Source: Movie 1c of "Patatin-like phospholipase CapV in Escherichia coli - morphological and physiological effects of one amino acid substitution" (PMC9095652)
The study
The authors express CapV, or a variant with one amino acid changed (CapVQ329R), from an arabinose-inducible plasmid (pBAD28) in the laboratory strain E. coli MG1655, and test what each protein does to the bacteria.

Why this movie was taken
It belongs to a set of six light-microscopy movies of live bacteria in TB medium at 37 °C, induced with 0.1% L-arabinose: empty-vector control, CapV and CapVQ329R, each at 4 h and 6 h. By its label, part c is CapVQ329R at 4 h. No label is visible in the frames shown and the match between file and condition could not be confirmed, so it may be another of the six. Single panel, with no fluorescent marker described; the coloured bands in the background are not described as a signal and are probably a recording artefact. The frame interval and scale are not given. The file has 619 frames.

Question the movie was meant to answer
What do the cells look like at this time after induction, and do they move?

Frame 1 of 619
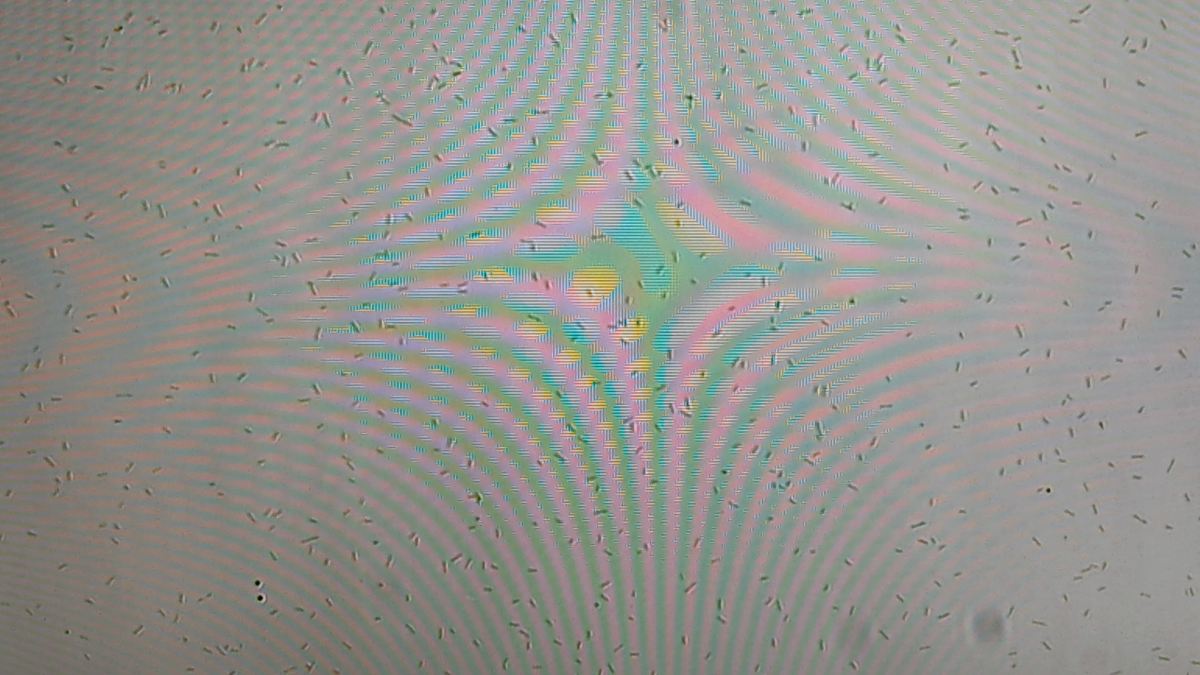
These are live E. coli MG1655, rod-shaped bacteria that elongate along their side walls and divide at mid-cell, where FtsZ assembles a ring that recruits the septum-building machinery. When flagellated, they swim by rotating several helical flagella in runs and tumbles. Arabinose switches on the plasmid promoter, so cells carrying a capV plasmid make the patatin-like phospholipase, an enzyme family that cleaves acyl chains from membrane lipids. In related anti-phage systems, CapV is kept in check until a cyclic dinucleotide activates it. The published work reports that CapVQ329R, but not CapV, blocks division and makes cells filament, independently of the SOS inhibitor SulA, and also restricts flagella production and swimming. The movie therefore tests two outputs, cell length and motility.

In this frame the population is dividing normally, or at least has not filamented: hundreds of separate short rods fill the field, with some slightly longer or paired end to end, probably around division, and no long filaments. That is not what strong CapVQ329R activity should look like. It would fit the control or wild-type CapV, though a weak or early effect remains possible. The rods lie in all directions, with no common alignment, but one frame cannot show whether they swim, drift or sit on the glass.

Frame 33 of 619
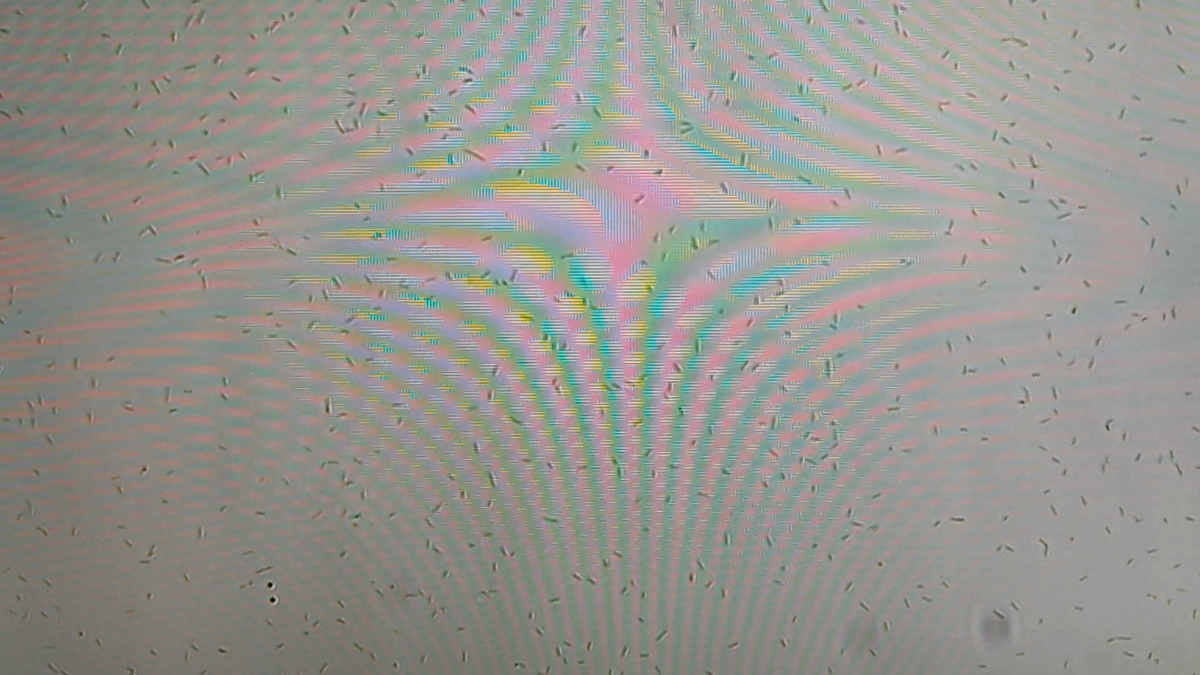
Most of the bacteria are swimming, and a minority are attached to the glass. Followed step by step, the moving rods advance on continuous paths with their own headings, typically covering two to five cell lengths in this interval, which is why local groupings have been replaced. About one rod in seven is still in place relative to the two dark spots, which shift by about a cell length as the view drifts. One such group, a small arc of short rods, keeps its arrangement throughout. Moving and fixed cells lie side by side, so neither stage drift nor flow of the liquid explains the mixing. Rotating flagella do: each cell is carried along a path of its own. Many paths curve, so they are not ideal straight runs, and no tumble stands out.

Cell form is unchanged. The rods remain short and separate, with a few longer or paired, and no filaments appear among the new arrivals. That extends the first impression to more cells: a strong CapVQ329R division block is not evident here. The span is probably too brief for growth or division to register.

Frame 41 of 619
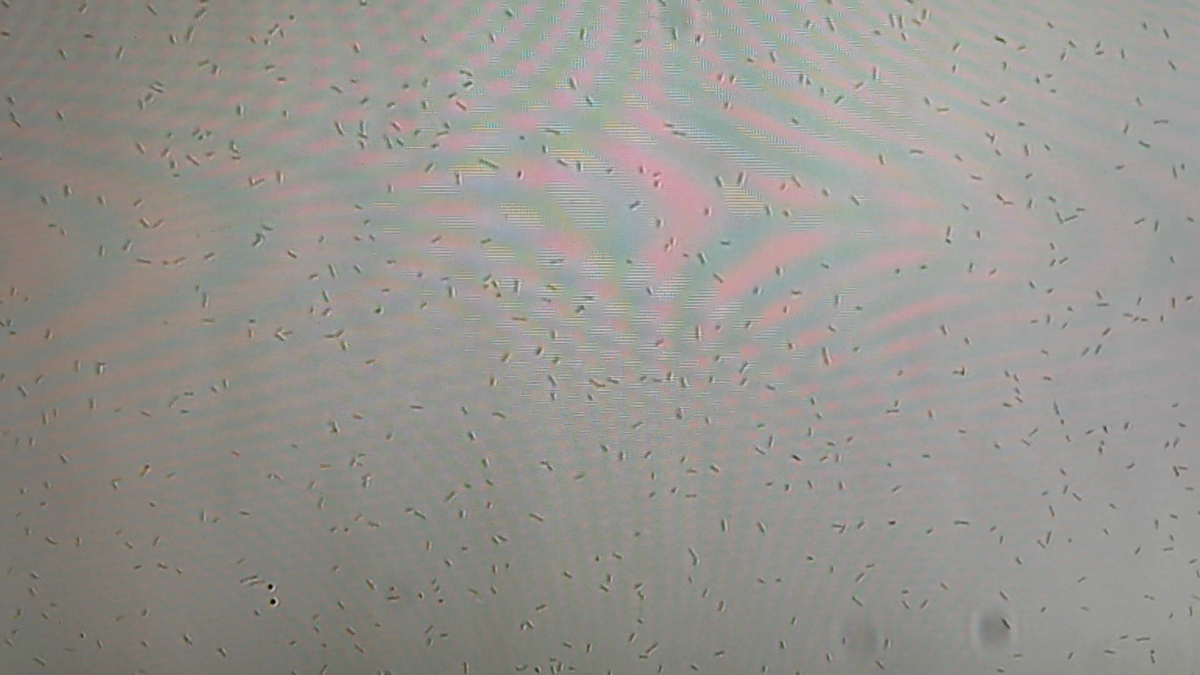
The moving bacteria keep to their own headings, as swimmers do. Over these few distinct frames a typical rod shifts by somewhat less than a cell length, and the faster ones by a little more. Each step continues the direction of the one before almost exactly, and about four in five movers travel along their own long axis. Brownian jostling would change direction at random from step to step, and a current would carry neighbours together, yet nearby movers show no common direction. Flagellar propulsion along the body axis therefore explains the movement.

Roughly one rod in four or five hardly moves relative to the two dark spots and is probably held by the glass. Without a frame interval the swimming speed can only be given per frame: about a quarter of a cell length per distinct frame. No tumble is seen.

The rods remain short and separate, with no filaments, so a strong division block by CapVQ329R is still not supported. Their sharper outlines come with the fading background bands and do not indicate a cellular change.

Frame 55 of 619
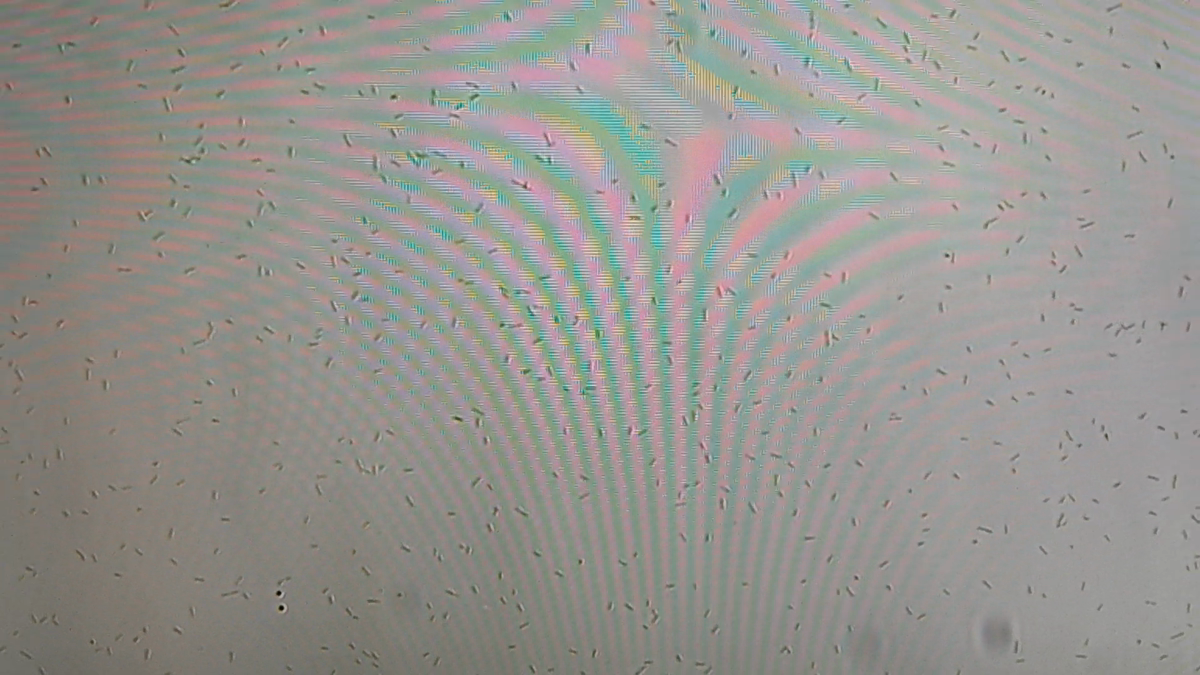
The bacteria fall into two kinds: swimmers, and cells fixed to the glass. Most rods move steadily on separate headings and cover one to two cell lengths, so much of the local pattern has turned over by the end. About one in five hardly moves relative to the dark spots, including the small arc of short rods, which shifts with those spots and keeps its shape while other cells pass.

Apparent stillness can mislead here, because the view itself drifts by nearly a cell length. A slightly longer rod that seems to hold its place is really creeping about one cell length relative to the glass, probably as a slow swimmer. The rods that shift with the spots are the attached ones, probably held by surface adhesion of the body or an appendage.

The rods remain short and separate. The movie still gives no sign of the filamentation or broad loss of movement expected from strong CapVQ329R activity.

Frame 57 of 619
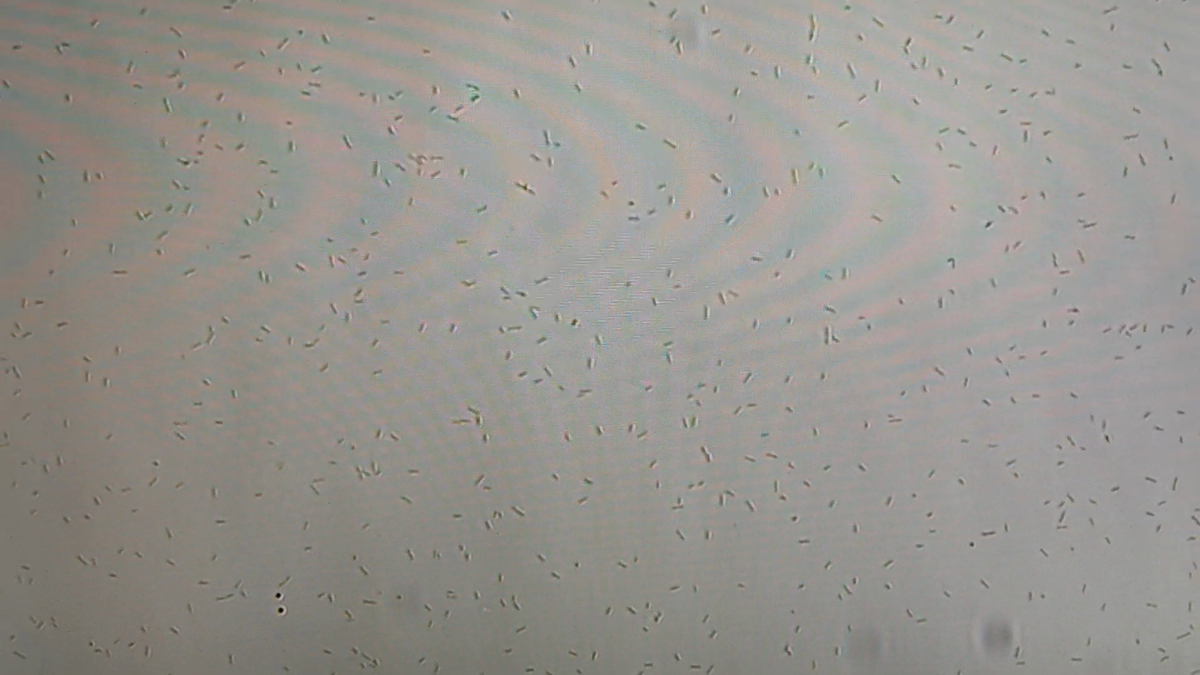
The bacteria continue on the courses they already had, in steps too small to rearrange the population. Nearly every rod in the centre can be matched to its earlier position, with the same neighbours and usually the same tilt. A typical rod advances about a quarter of a cell length, one or two come closer to half, and the attached cells do not measurably move. The moving rods continue in almost exactly the direction of their previous step, each on its own heading, so even this small shift is propulsion and not random jostling.

One rod shortens to a dark dot, perhaps tipping end-on so that its long axis points toward the viewer, though the strong bands blurred its earlier outline.

The mixing seen over longer spans is therefore built from many small, persistent steps, as expected when steady flagellar swimming is sampled often. Rods remain short and unfilamented.

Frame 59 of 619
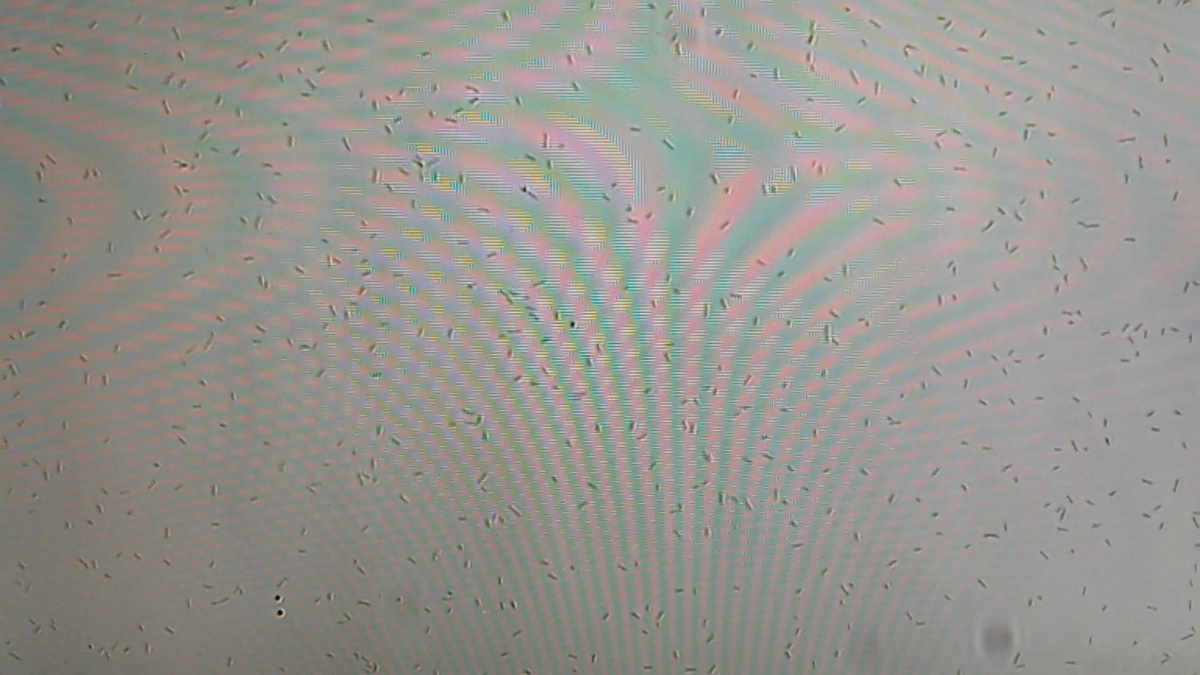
The swimmers take one more small step along their existing headings, probably a single distinct frame since about half the frames are duplicates. Nearly every rod that can still be read through the stronger bands keeps its neighbours. A typical mover advances about a quarter of a cell length in nearly the same direction as before, while attached rods shift only with the dark spots. No rod darts several lengths, so the swimmers share a moderate pace and none is exceptionally fast.

The short rod near the centre still looks like a compact dark dot, consistent with an end-on view. Such a cell could be tipping freely or held to the glass at one pole; continued rotation there would point to flagella, but this step does not show it.

The rods remain short, with no sign of a division block.

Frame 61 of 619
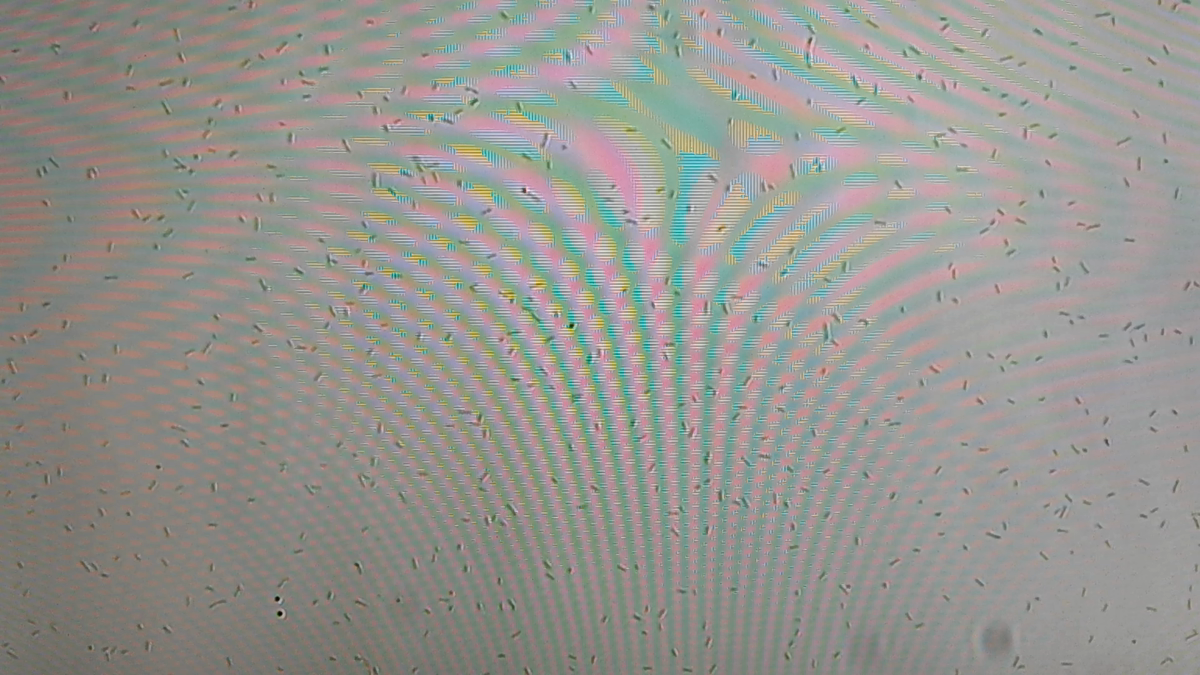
The swimmers advance by another small step, about a fifth of a cell length, and nearly every readable rod keeps its neighbours. Left of centre, two side-by-side rods close most of the gap between them. Nearby, two rods that had almost touched end to end now lie visibly apart. They are best read as two separate cells passing each other, since one short step is too brief for septation. Some apparently longer or paired forms in this population are therefore chance contacts between swimmers, not dividing cells.

Uneven motion over this step reflects cells with different headings and speeds, mixed with others held by the glass; movers again keep the direction of their previous step, which Brownian jostling would not. The compact dark body near the centre stays in place, though the bands hide whether it is an end-on cell or is rotating.

The rods remain short and unfilamented, so the evidence on CapVQ329R activity is unchanged.

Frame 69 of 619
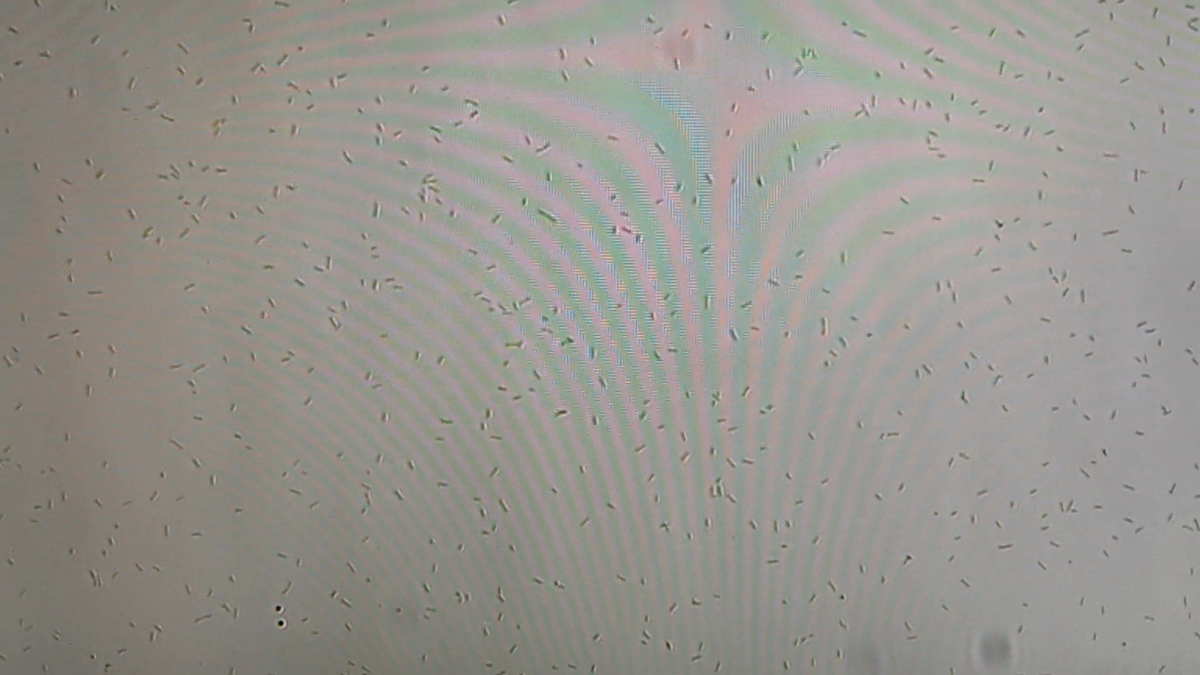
The bacteria keep swimming on separate courses. Over these few distinct frames a typical rod covers about a cell length, mostly along its own axis, so small groups such as the crowded rods right of centre remain recognisable while spacings change. About a quarter of the rods hardly move relative to the glass.

The two dark spots and the blurred disc shift steadily together by nearly a cell length as the view drifts. The arc of attached rods goes with them, but the longer rod that looks still does not follow, so it is moving against the drift relative to the glass.

The compact dark body near the centre opens out into a short rod lying at a new angle, so it was most likely one cell seen end-on and now tipping flat. It shifts only slightly relative to the glass meanwhile, which suggests that it is hindered near the surface, though not firmly fixed.

The rods remain short and unfilamented.

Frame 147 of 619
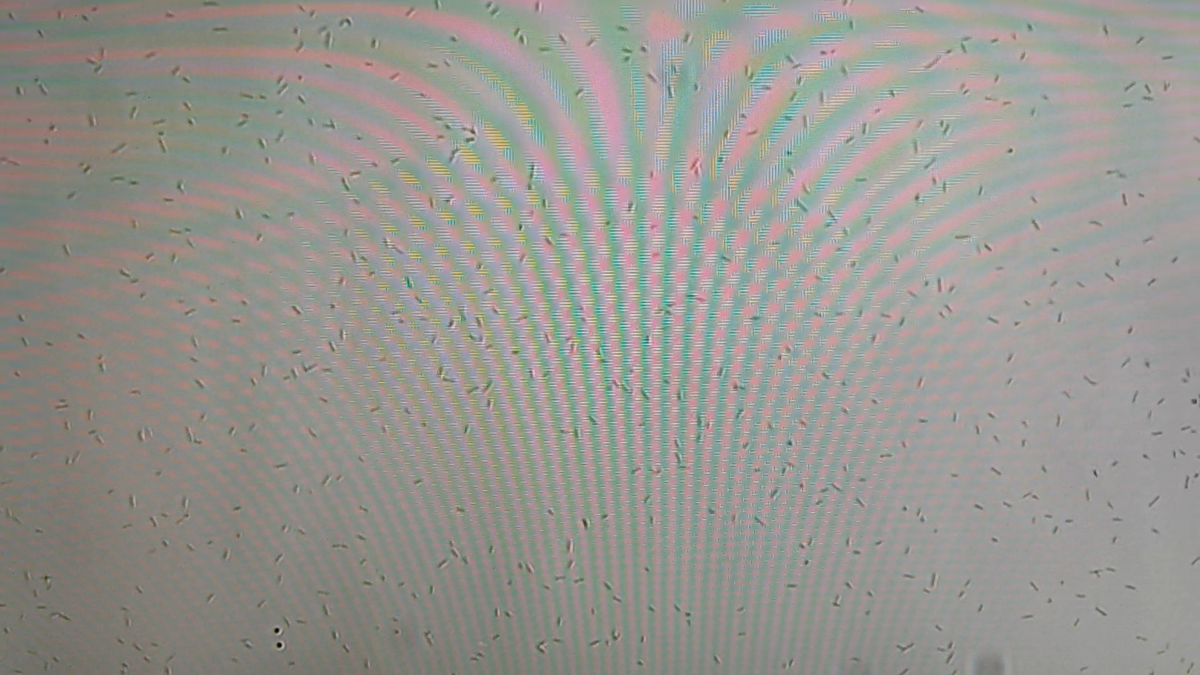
The bacteria mix thoroughly over this longer span because most of them are swimming: many can be followed along smooth, often curved paths of six to nine cell lengths, each with its own heading. Stage drift cannot explain it, because the two dark spots move together by only about two cell lengths, mostly early. Neighbours share no common direction, which also rules out a current as the main cause.

Beneath this traffic a stable minority stays attached. About one rod in eight is still at the same place on the glass at the end, including the arc of short rods. A few attached cells are not idle: at least two short rods spin about a fixed point for three to four full turns, keeping one sense of rotation. In other work, cells tethered to glass are used to measure how fast single flagellar motors turn (PMC6079164), so working motors are the likely cause here too.

The pace of swimming is steady from start to end. The rods are still short, with a few about twice the usual length, probably predivisional cells or touching pairs. No filaments appear, so there is still no sign of a strong CapVQ329R division block.

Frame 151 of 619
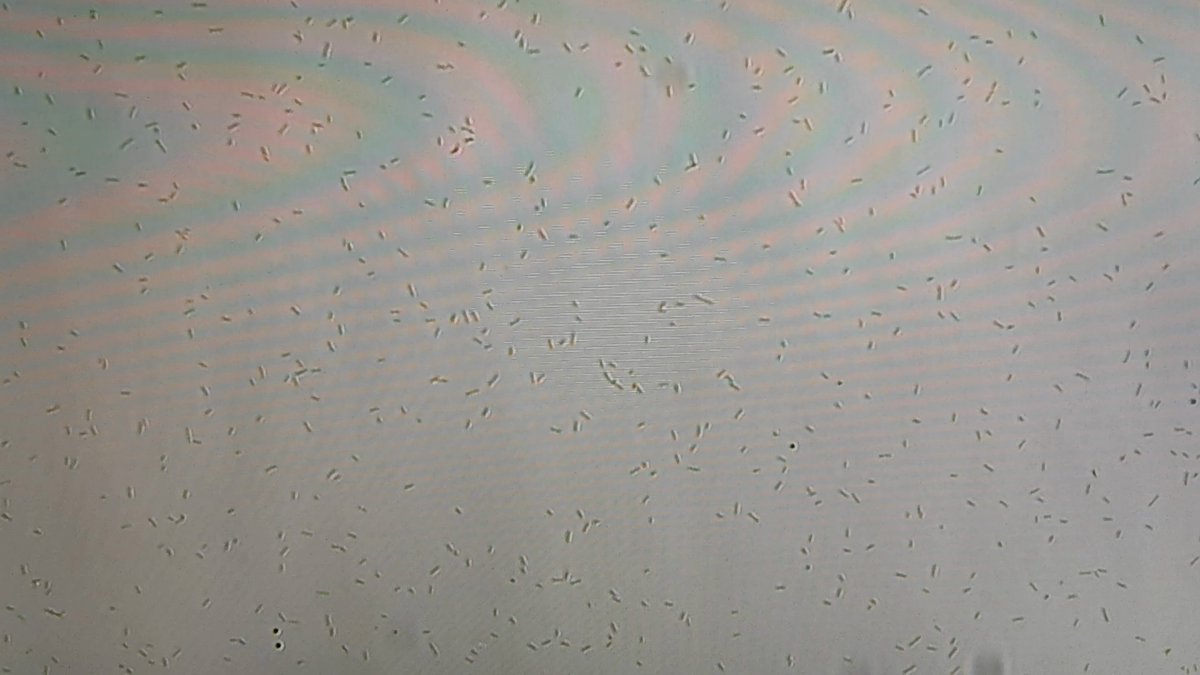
The bacteria continue to swim independently, but these few frames are so short that each covers only about half a cell length and nearly every readable rod in the centre keeps its neighbours. A longer rod just right of centre moves a little under half its length along its own axis, at about the pace of the shorter swimmers, while some rods farther up hardly move. The two dark spots stay in place, and neighbours head in different directions, so neither stage drift nor a uniform flow explains this. Movers across the field travel mostly along their long axes and keep their previous direction, as cells pushed from behind by flagella would. Easier lengthwise diffusion would not keep the direction.

The fading bands expose many rods in the centre that were hard to read. They too are short, and the longer one is only about twice the usual length, probably predivisional or two cells end to end. The centre was not hiding filaments, so a strong CapVQ329R division block remains unsupported.

